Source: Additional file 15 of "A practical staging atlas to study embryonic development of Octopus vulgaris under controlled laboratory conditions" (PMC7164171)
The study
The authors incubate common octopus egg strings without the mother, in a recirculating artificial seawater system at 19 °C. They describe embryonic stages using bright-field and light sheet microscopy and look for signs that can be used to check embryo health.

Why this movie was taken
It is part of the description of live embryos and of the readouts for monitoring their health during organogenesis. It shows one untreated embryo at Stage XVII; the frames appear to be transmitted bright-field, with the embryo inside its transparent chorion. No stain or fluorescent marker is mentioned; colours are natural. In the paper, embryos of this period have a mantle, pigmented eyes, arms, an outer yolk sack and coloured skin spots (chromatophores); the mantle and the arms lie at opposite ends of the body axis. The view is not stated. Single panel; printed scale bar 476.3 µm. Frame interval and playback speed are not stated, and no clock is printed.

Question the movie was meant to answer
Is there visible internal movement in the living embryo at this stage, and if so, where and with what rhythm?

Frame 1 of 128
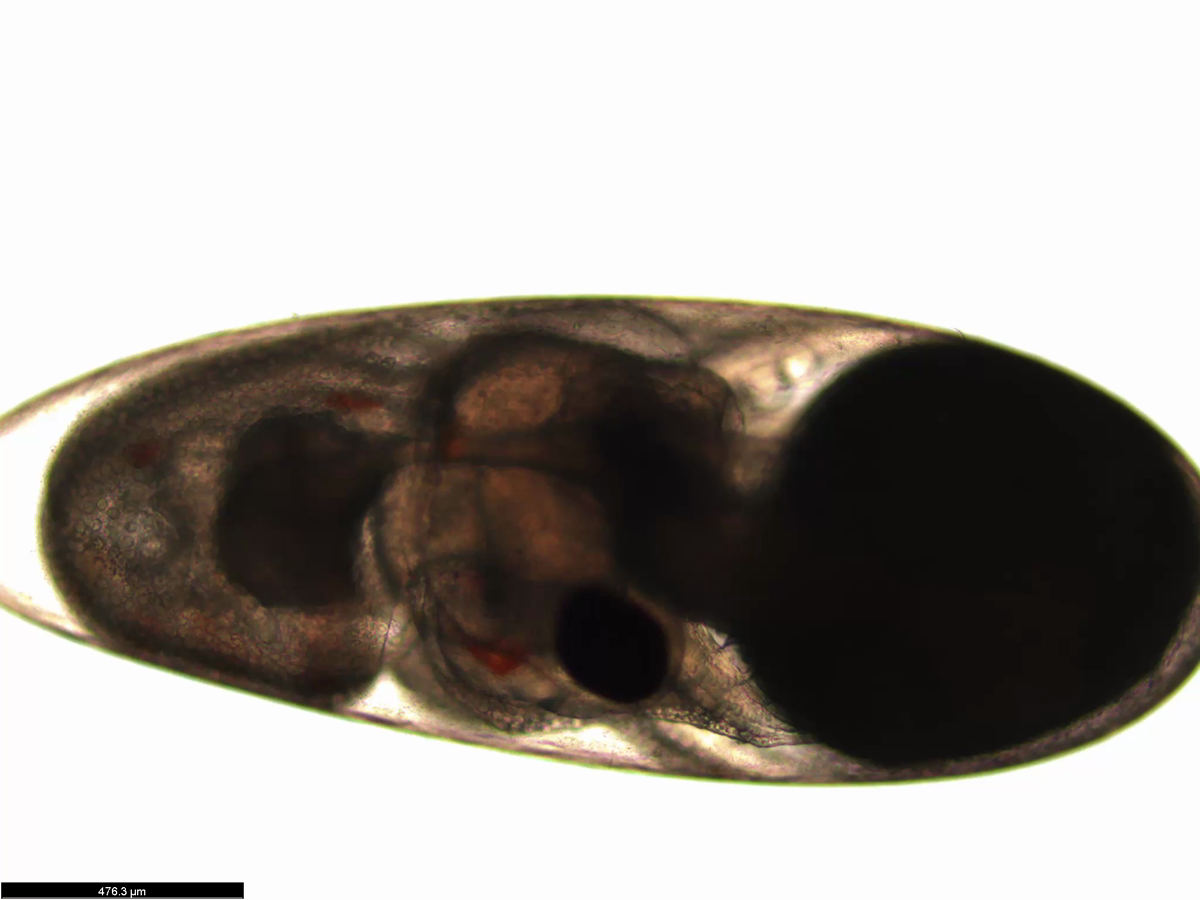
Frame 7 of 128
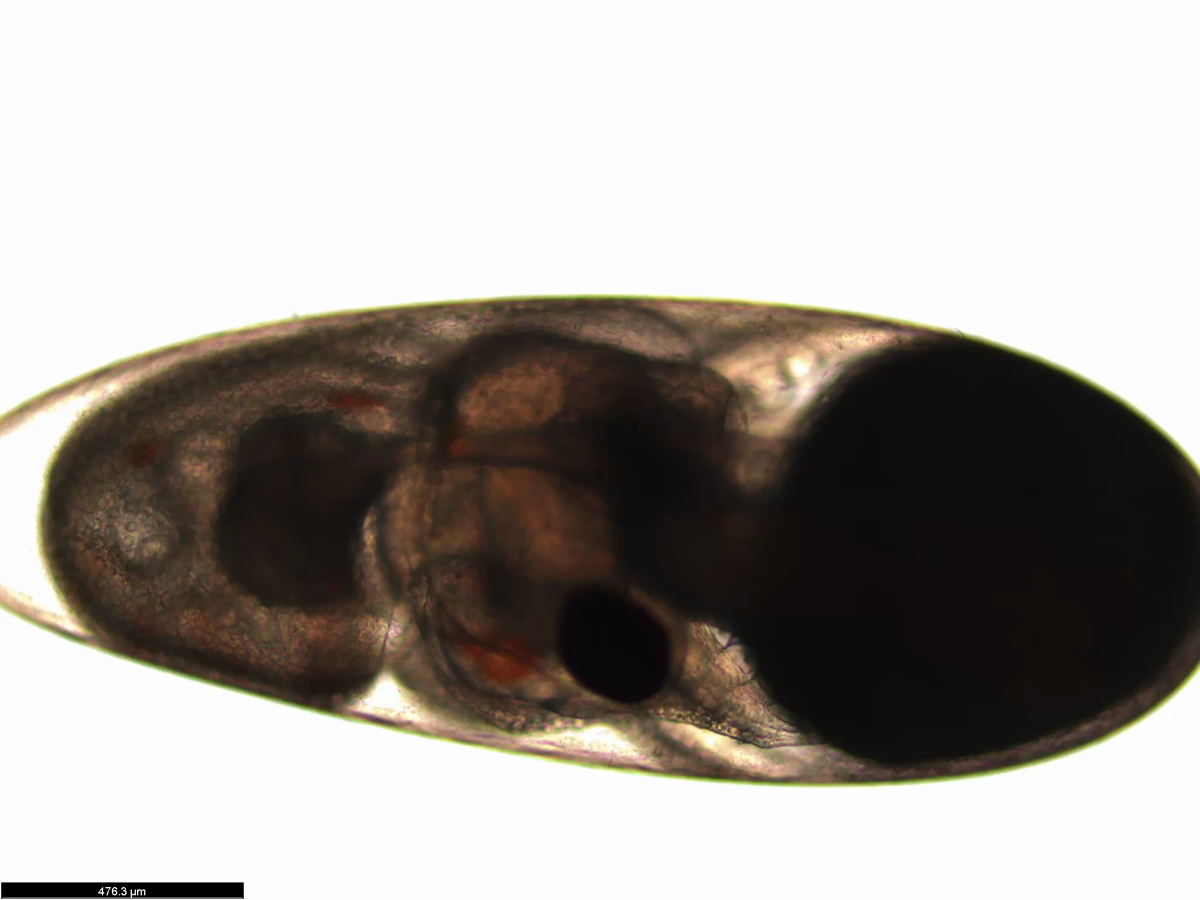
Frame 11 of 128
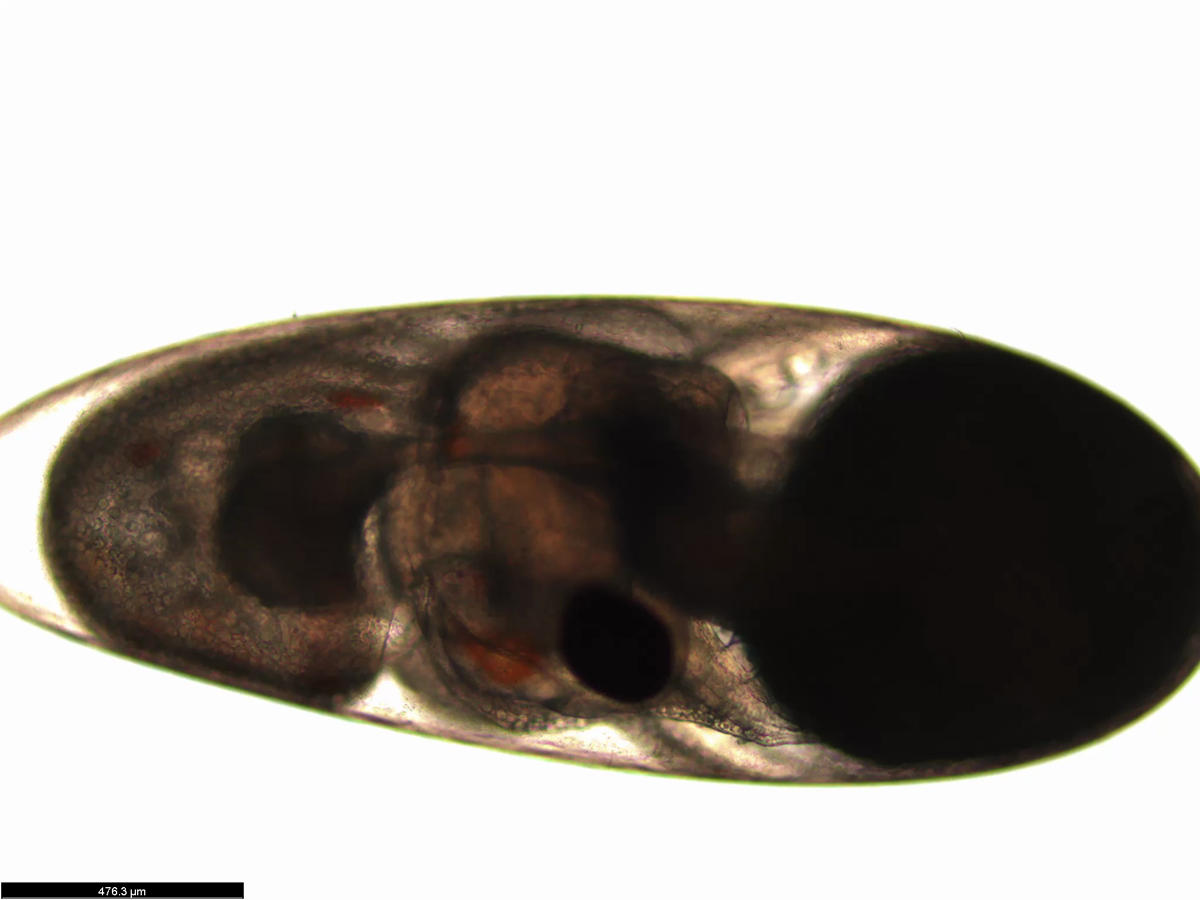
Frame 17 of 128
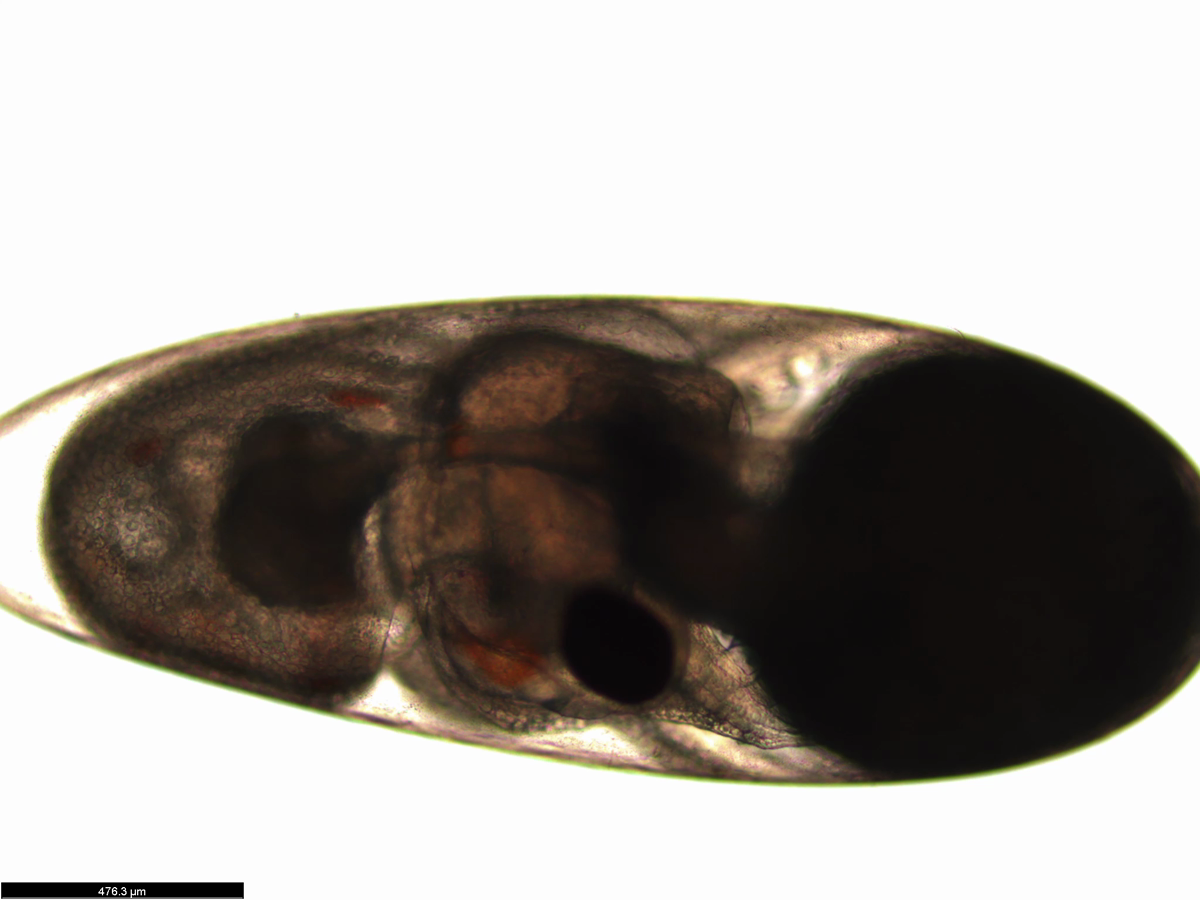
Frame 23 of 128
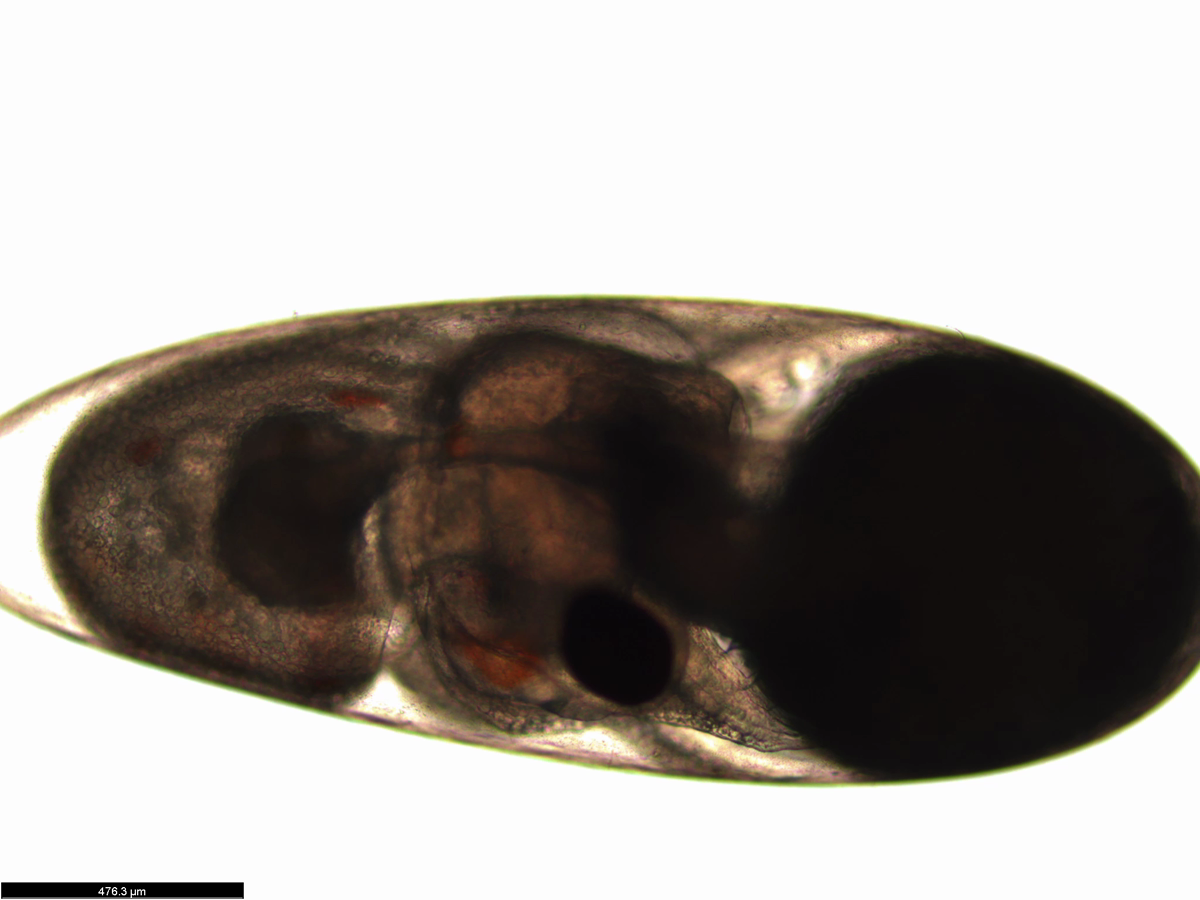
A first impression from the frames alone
A slow deformation travels around the yolk sac in one fixed order, still present at Stage XVII. Seen: the same order recurs with a period of about 53-55 frames (roughly ten presumed heartbeats). The shoulder opposite the eye retreats, the far end fills, the eye-side flank fills (11-17, 66-72, 119-125), the far end lifts (by 33 and 86), the sac pauses, then yolk crosses back (49-56, 102-109). The order did not reverse in the two and a bit cycles recorded. Established: yolk-sac contraction waves are known in octopus embryos, and the study's caption for its yolk-contraction movie places them in Stages IX-XVI. Inference: a paced peristaltic wave with a preferred direction persists beyond that range, overlapping with a working heart-like pump. The contracting cells are not visible, and a circling tilt of the sac about its neck would trace a similar path.

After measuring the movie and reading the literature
Yolk-sac squeezing waves continue beside a beating heart
In the one octopus embryo filmed to show its heartbeat, and labelled Stage XVII, the yolk sac is still being deformed by a slow wave that goes round it in the same order in both cycles recorded, a known movement that the paper says fades around Stage XVI.

What is not tested comes first. There is one live embryo labelled Stage XVII, no clock and no muscle or calcium label. So how long the waves last in general, what drives them and how fast they are cannot be settled here.

The first reader's observation holds. In this embryo the outer yolk sac is deformed by a slow wave. Traced on rays from the sac centre, most of the visible yolk edge moves 25-49 um while the chorion moves less than 2 um. In 2 of 2 complete passes, filling starts at the shoulder opposite the eye, goes round the far end and finishes on the eye side; fill time follows angle with rank correlation 0.99, though about one local step in six goes backward. The passes are 53-56 frames apart, and no frame repeats.

Is it a wave in the wall or a tilting sac? A rigid move of the outline fits 85% of the variance, which counts for the rival, but a bulge circling a near-round sac looks the same. The clear layer over the yolk is the better test. On the eye flank the outer edge is still to about 1 um at the chorion while the yolk edge moves 45 um, and the layer swells from about 10 to over 50 um. On the free shoulder the layer also thickens and thins, although its outer edge moves too. Tilting about the neck leaves half the movement unexplained. Envelope contraction with blood shifting beneath it is the inference.

The paper already knows the phenomenon: peristaltic waves of the yolk envelope from Stage IX, ceasing around Stage XVI, and both Stage XI live movies show waves. What is left is small: the paper's own Stage XVII heartbeat movie still contains them. 'Around' leaves room for this, and the yolk proportion here is nearer the paper's Stage XVI picture than its Stage XVII one. A preferred direction rests on two passes in this embryo and one in the Stage XI embryo.

A by-product was tested and weakened. In file frames the heart slows once per wave, from about 4.6 to 6.3 frames per beat. A speck drifting in the water slows at the same times, and timed against it the change shrinks to 2-12%. Uneven frame timing may therefore explain much of it. Time-stamped, faster recording of several Stage XV-XVIII embryos would settle both when the waves stop and whether they touch the heartbeat.

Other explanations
1. Rigid tilt or circling of the sac as the whole cause: about 6%. For: 85% of outline variance fits a rigid move. Against: neck rotation alone leaves 52-53% unexplained, and the layer under the fixed chorion changes about five-fold. Some displacement does accompany the wave.
2. Mantle or whole-body breathing movement: about 3%. For: the mantle-edge gap and eye move at the wave period. Against: it would not make an ordered front round the sac.
3. Passive pumping by the heart: about 2%. About ten beats occur per wave.
4. Artefact (drift, focus, codec, loop): under 1%. Static chorion, no repeated frames. A five-frame jump also present on the chorion is probably codec keyframes; it does not produce a 53-frame cycle.

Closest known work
Nearest: PMC7164171 (the source; passages opened). Same: peristaltic yolk-envelope waves, shown at Stage XI. What is left as new: a measured order in two passes, and the wave's presence in one embryo labelled Stage XVII, just past the stated 'around Stage XVI'.
PMC11255218 (Octopus maya, opened): circulatory activation at stages XIV-XVI; returned passages describe no yolk-sac waves.
PMC3945787 (cuttlefish haemocyanin) and PMC5496417 (O. vulgaris digestive system), both opened: no yolk-sac wave in the returned passages.
Ten searches found no open paper on cephalopod yolk-sac waves. The classical work cited by the source (refs 12, 33) was not available and may already cover overlap with the heartbeat.

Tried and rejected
- Rigid fit of the outline: not decisive.
- Neck-pivot tilt: rejected as the full cause.
- Looped or spliced file: rejected.
- Heart slowing once per wave: strong in frame units, much weaker against the speck clock; demoted to a lead.
- Strict 1:10 wave-heart locking: not supported, since the wave intervals differ (55.7 and 52.9 frames).
- Direction in Additional file 1: lag slopes change sign with embryo rotation and alias; not used.
- Repeat period in Additional file 14: none found; only one pass is recorded.
- Seconds, and mapping the on-screen order to anatomical sides: not possible.

